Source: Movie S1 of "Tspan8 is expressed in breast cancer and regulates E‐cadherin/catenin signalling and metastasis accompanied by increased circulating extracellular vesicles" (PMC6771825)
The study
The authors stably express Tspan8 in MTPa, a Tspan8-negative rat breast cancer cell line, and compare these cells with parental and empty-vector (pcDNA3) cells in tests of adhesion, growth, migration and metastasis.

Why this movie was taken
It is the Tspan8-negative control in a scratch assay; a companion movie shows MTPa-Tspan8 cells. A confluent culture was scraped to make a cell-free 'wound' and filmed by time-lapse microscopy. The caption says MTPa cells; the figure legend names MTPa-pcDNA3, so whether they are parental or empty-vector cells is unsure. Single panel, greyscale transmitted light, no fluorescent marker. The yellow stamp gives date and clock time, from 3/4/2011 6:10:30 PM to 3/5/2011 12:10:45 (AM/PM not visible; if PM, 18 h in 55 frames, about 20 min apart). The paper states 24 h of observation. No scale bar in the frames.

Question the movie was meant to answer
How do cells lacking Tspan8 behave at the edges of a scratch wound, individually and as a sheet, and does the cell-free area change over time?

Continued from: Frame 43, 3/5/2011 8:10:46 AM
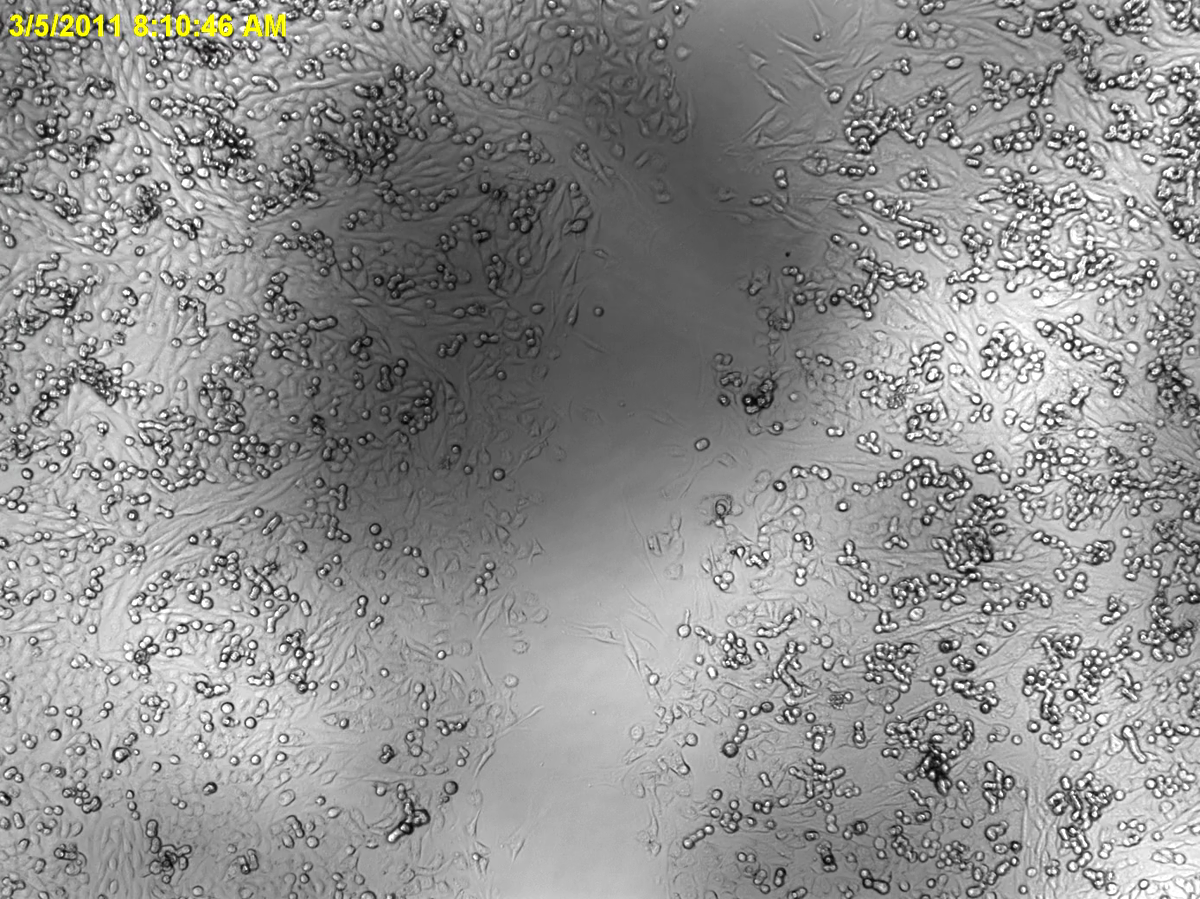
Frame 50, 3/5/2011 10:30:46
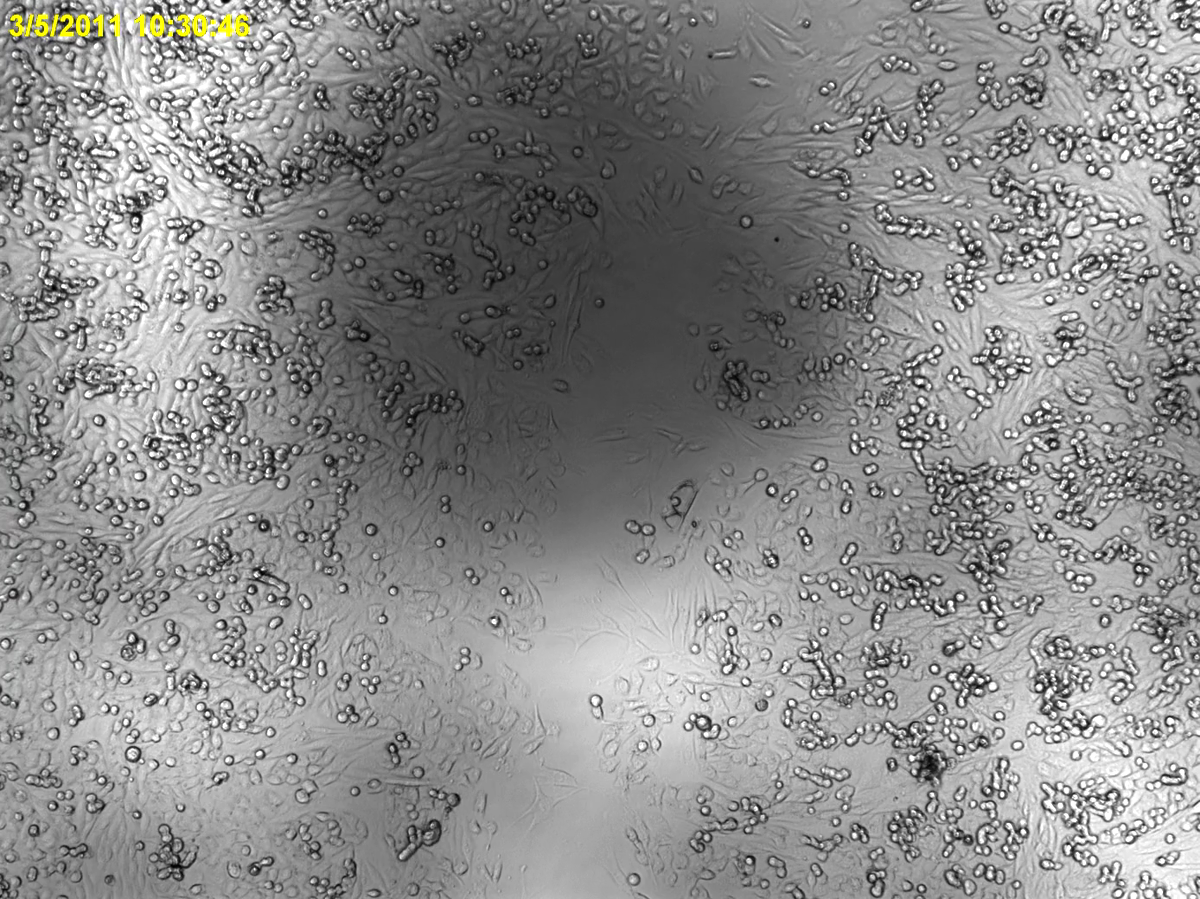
The two fronts are starting to meet, so the wound is closing by bridging at separate points rather than as one even line. Near the top, cells of the left group and spindle cells from the right flank now lie intermingled, with little or no clear space between them. Whether they form stable junctions or simply crawl among each other cannot be told here.

Lower down, elongated cells fan out from the right flank and loose, flat cells face them from the left, leaving only a cell length or two in places. Larger bare areas remain above mid-height and near the bottom, where a branched cell sits nearly alone. Only about a fifth of the starting gap is left. Motility is therefore substantial without Tspan8.

The lone round cell I noted in the gap elongates and is replaced by two adjoining flat cells at about 8:30 AM, which then crawl on the same ground. It most probably divided, so even a cell out of visible contact with the sheet can complete mitosis. Another cell in the left sheet follows the same course at about 9:50 AM.

The round population has grown: refractile cells cover roughly a third more of the flanks than at the start. Divisions with slow respreading could add to it, as could loosened or dying cells. The clusters also remodel, one deep on the right compacting from a strand into a ball, consistent with mutual adhesion. At the right front the thin-walled body has enlarged and is carried farther into the gap.

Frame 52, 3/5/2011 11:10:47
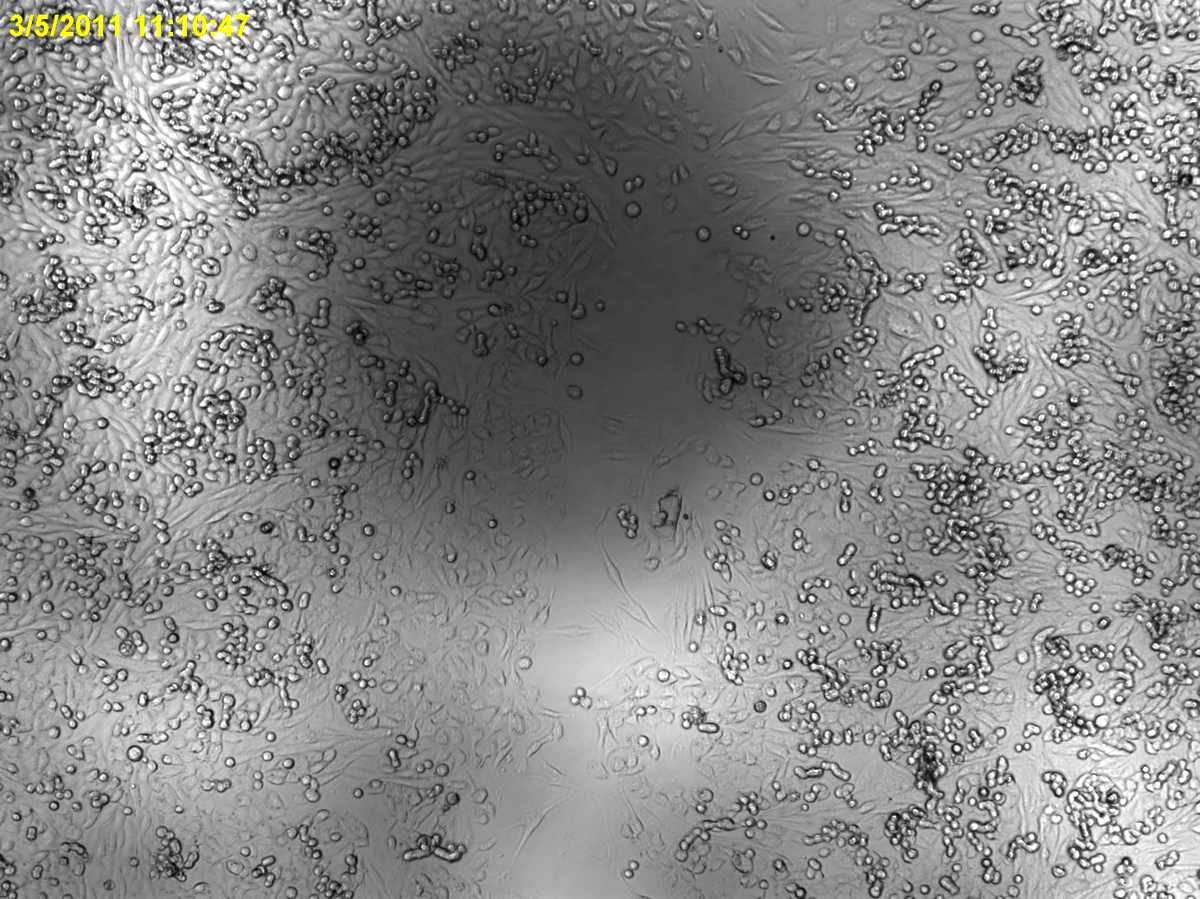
The fronts keep meshing by crawling, and cells are now dividing right where they meet. Near the top, an elongated cell in the crossing zone gives way to a large, smooth round cell about 20 minutes into this interval, and two smaller round cells now sit side by side at that spot. Mitotic rounding followed by cytokinesis fits well and matches the divisions seen earlier in the sheets and in the gap. A second round cell has appeared just below the pair. Proliferation thus adds cells within the closing gap itself, although a single division adds little area beside migration.

In the lower middle, spindle cells from the right stretch long processes across most of the remaining gap toward the left flank. Below them, the branched cell I described is no longer recognisable and a slender spindle lies nearby; it may have retracted its side protrusions and polarised. Bare areas persist above mid-height and near the bottom.

Deep in the left sheet, an elongated refractile body has become a dark, compact spot. It may be dying, but two round cells stacked on each other would look the same.

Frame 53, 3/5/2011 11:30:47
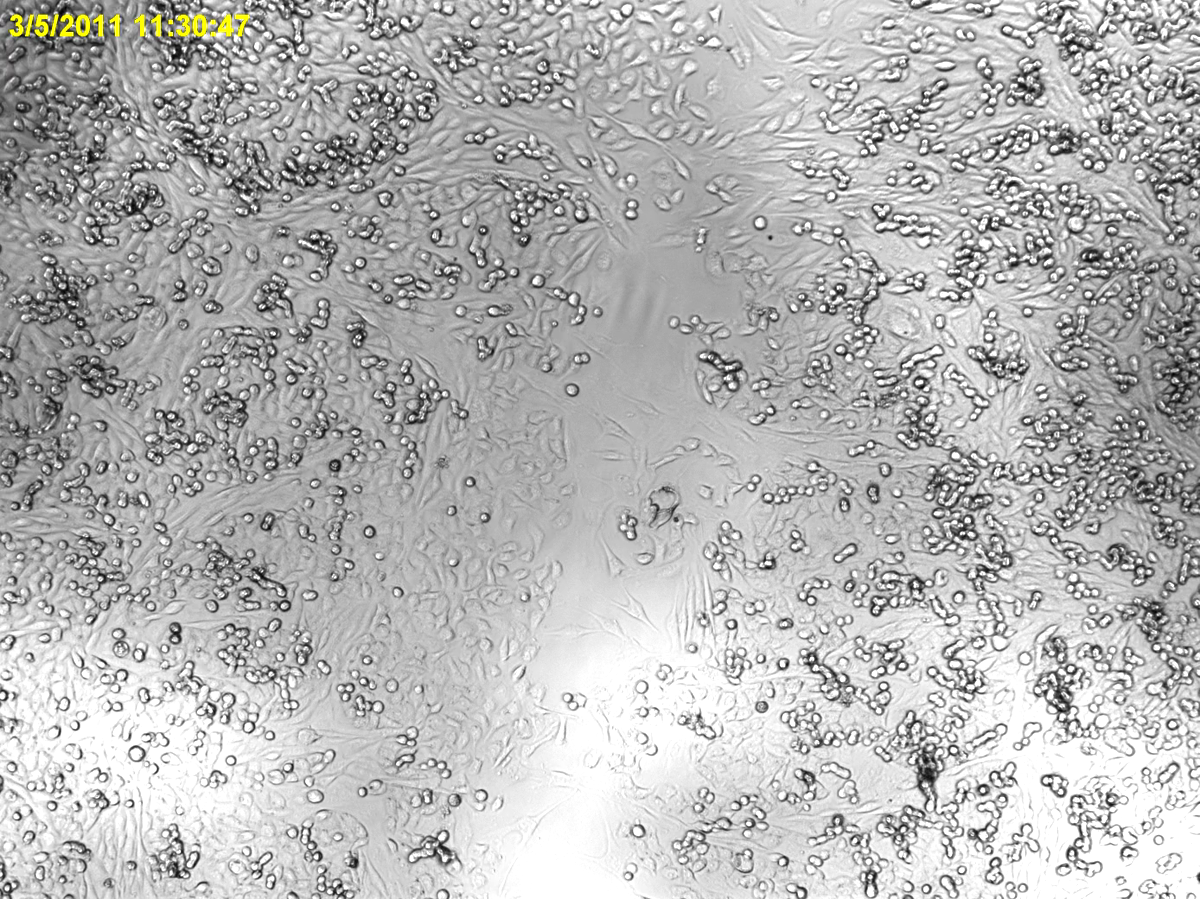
Closure has barely progressed in these 20 minutes, which fits slow crawling by individual cells rather than a rapid sheet movement. Most of the apparent difference is a change in illumination. It exposes the upper gap more clearly, with bare substrate still above mid-height, but the overexposed bottom gap cannot be judged.

The better view also tempers my account of the top: left-group and right-flank cells intermingle at a crossing point, but open substrate lies close by, so contact there is more local than I described.

Mitosis around that crossing is frequent. The round cell just below the earlier pair is now a vertical doublet, and a second round cell a few cell widths toward the right flank has also been replaced by a doublet. Both probably divided, making three likely divisions around the meeting point within about 40 minutes.

Deep in the left sheet, round cells shift by about their own diameter while the flat bundles beneath hold their arrangement, consistent with weak attachment. The dark, compact body there has opened into an elongated, bright-cored pair, so it looks more like stacked round cells than a dead one.

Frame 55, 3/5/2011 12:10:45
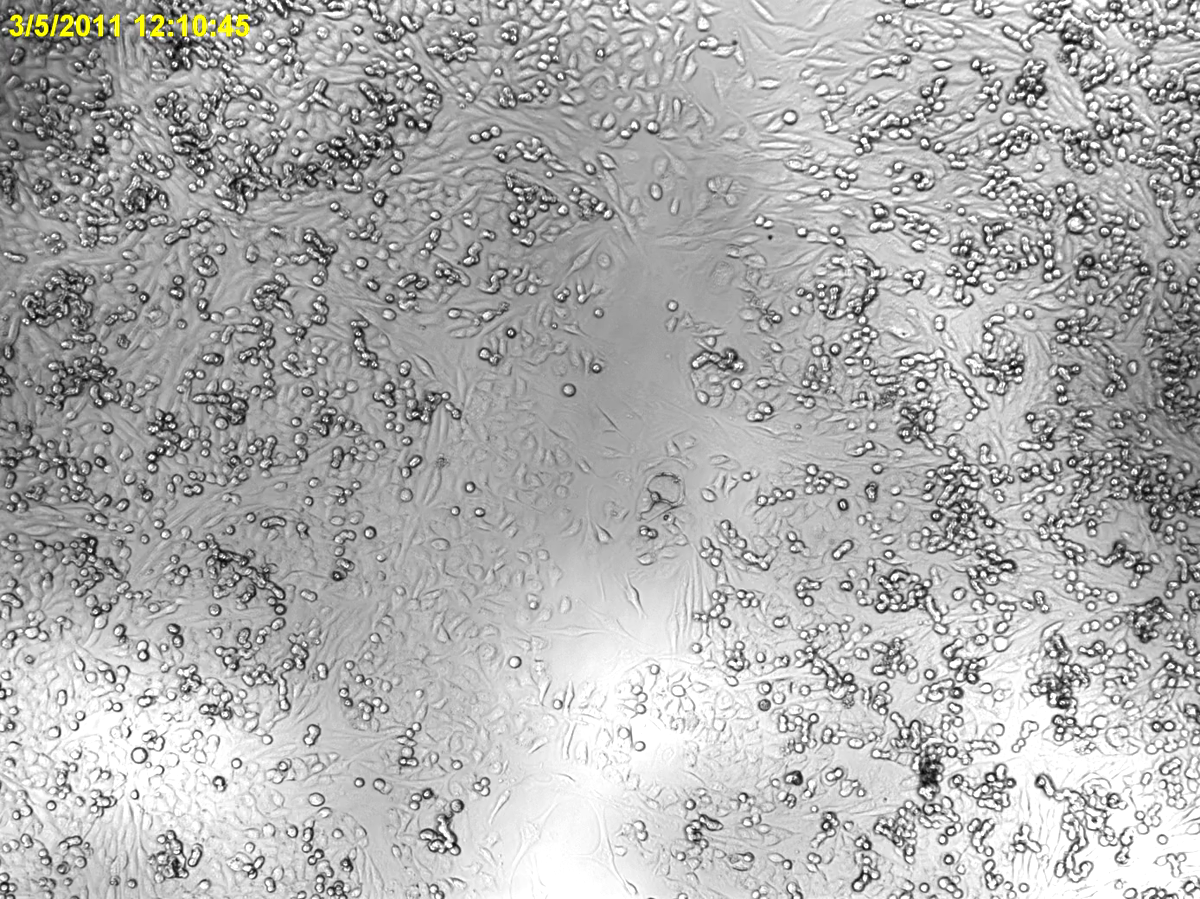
The cells are still crawling, and division continues deep in the left sheet as well as at the meeting fronts. Among the flat bundles there, a large, smooth cell rounds up and about 20 minutes later a doublet occupies the same spot. This sequence strongly suggests mitosis, though without a nuclear marker it stays probable. The doublets near the crossing are no longer distinct and mainly flat cells lie there, which fits daughters respreading within about 40 minutes.

The bright-cored pair in the left sheet has stretched and shifted slightly, which fits mobile round cells rather than a corpse. The thin-walled body in the gap is now at its largest. It is the same one that began at the right margin, and the advancing cells have carried it several cell widths inward.

At the front, less glare reveals slender and branched cells in the bottom gap, and spindle cells still reach between the flanks above it. Bare substrate persists above mid-height. After 18 hours, these Tspan8-negative cells have reduced the wound to roughly 10 to 20% of its starting area by loose, partly individual crawling, with division adding cells, but they have not sealed it.

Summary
These Tspan8-negative cells close a wound mainly by loose crawling of flat cells, while dividing throughout. At 6:10 PM the strip is almost empty, bordered by mixed polygonal and spindle cells beneath many round cells. By 8:30 PM both margins have tightened, the left into a nearly continuous edge. From about 10:50 PM they loosen: a few cells protrude while staying attached, and by 1:10 AM spindle cells reach about a cell length into the gap. By 5:50 AM some flat cells lie in the gap without visible contact, while others advance in loose groups. Followers fill in behind by 8:10 AM, and the fronts intermingle locally near the top by 10:30 AM. At 12:10 PM (18 h) the wound is much narrower, but bare patches remain.

Traction-driven migration, probably integrin-based, best explains this. Cells repeatedly round up, become doublets and mostly flatten again, from the first hours onward and in the sheets, at the margins and inside the gap; these are probable divisions, which add cells but not the directed advance of the edges. Round cells cluster and shift without spreading en masse, their cover of the flanks grows by about a third, and some cells appear to die.

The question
The movie answers this largely. Cells lacking Tspan8 clearly invade the wound: the cell-free area is about 90% of its start at 8:30 PM, 70% at 1:10 AM, a little under half at 5:50 AM, a third at 8:10 AM and 10 to 20% at 12:10 PM, so closure is slowest in the evening and roughly steady after about midnight. Individually, front cells extend narrow processes, lengthen, shorten and reorient, and some separate from the sheet (5:50 AM). As a sheet, they first form a cohesive edge (8:30 PM), then advance unevenly as loose groups rather than one tight front. In the companion movie, MTPa-Tspan8 cells keep a more uniform polygonal sheet with far fewer round cells at the start, and about three quarters of the gap is still open after the same 18 h. That contrast suggests Tspan8 favours cohesion over invasion of the gap, but it is one movie per line with different starting cultures. In other work Tspan8 is found in complexes with integrins and with E-cadherin and p120-catenin (PMC10814125), so either adhesion system could be involved. Cell contacts cannot be judged at the junction level, illumination hides parts of the gap, and the stated last six hours are not shown.

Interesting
First, the edge tightens before it loosens (8:30 to 10:50 PM). The cells may first re-form contacts or contract, then weaken adhesion. I am moderately sure of the sequence, unsure of the cause. Live E-cadherin and actin reporters, with myosin inhibition, could test it.

Second, round cells become more numerous on the sheet, and one heap moves inward after flat cells advance past it. Most probable divisions flatten again within about 40 minutes, but one pair of daughters at the left margin appears to stay rounded for about two hours (1:30 to 3:30 AM). Slow respreading of daughters may therefore feed a cohesive, poorly spread population that crawling cells carry. I am confident of the increase, unsure of its source. A nuclear marker with sparse membrane labelling, viability dyes and replating could separate daughters, dying cells and loosened cells, and show who carries whom.

Third, one pale, swollen body at the right margin is present from the first hour, shrinks to a dark remnant by 5:50 AM, then refills into a large thin-walled vesicle as it is carried into the gap (8:10 AM to 12:10 PM). This reversible change fits a vacuolated cell or fluid-filled blister better than simple lysis; I am sure it is one body, unsure what it is. Another body, deep in the left sheet, balloons and crumples within about an hour before 5:50 AM, and that does suggest lytic death. A membrane dye with propidium iodide and a caspase reporter could distinguish vacuole, blister and corpse, and an unscratched culture would test whether wounding causes either.

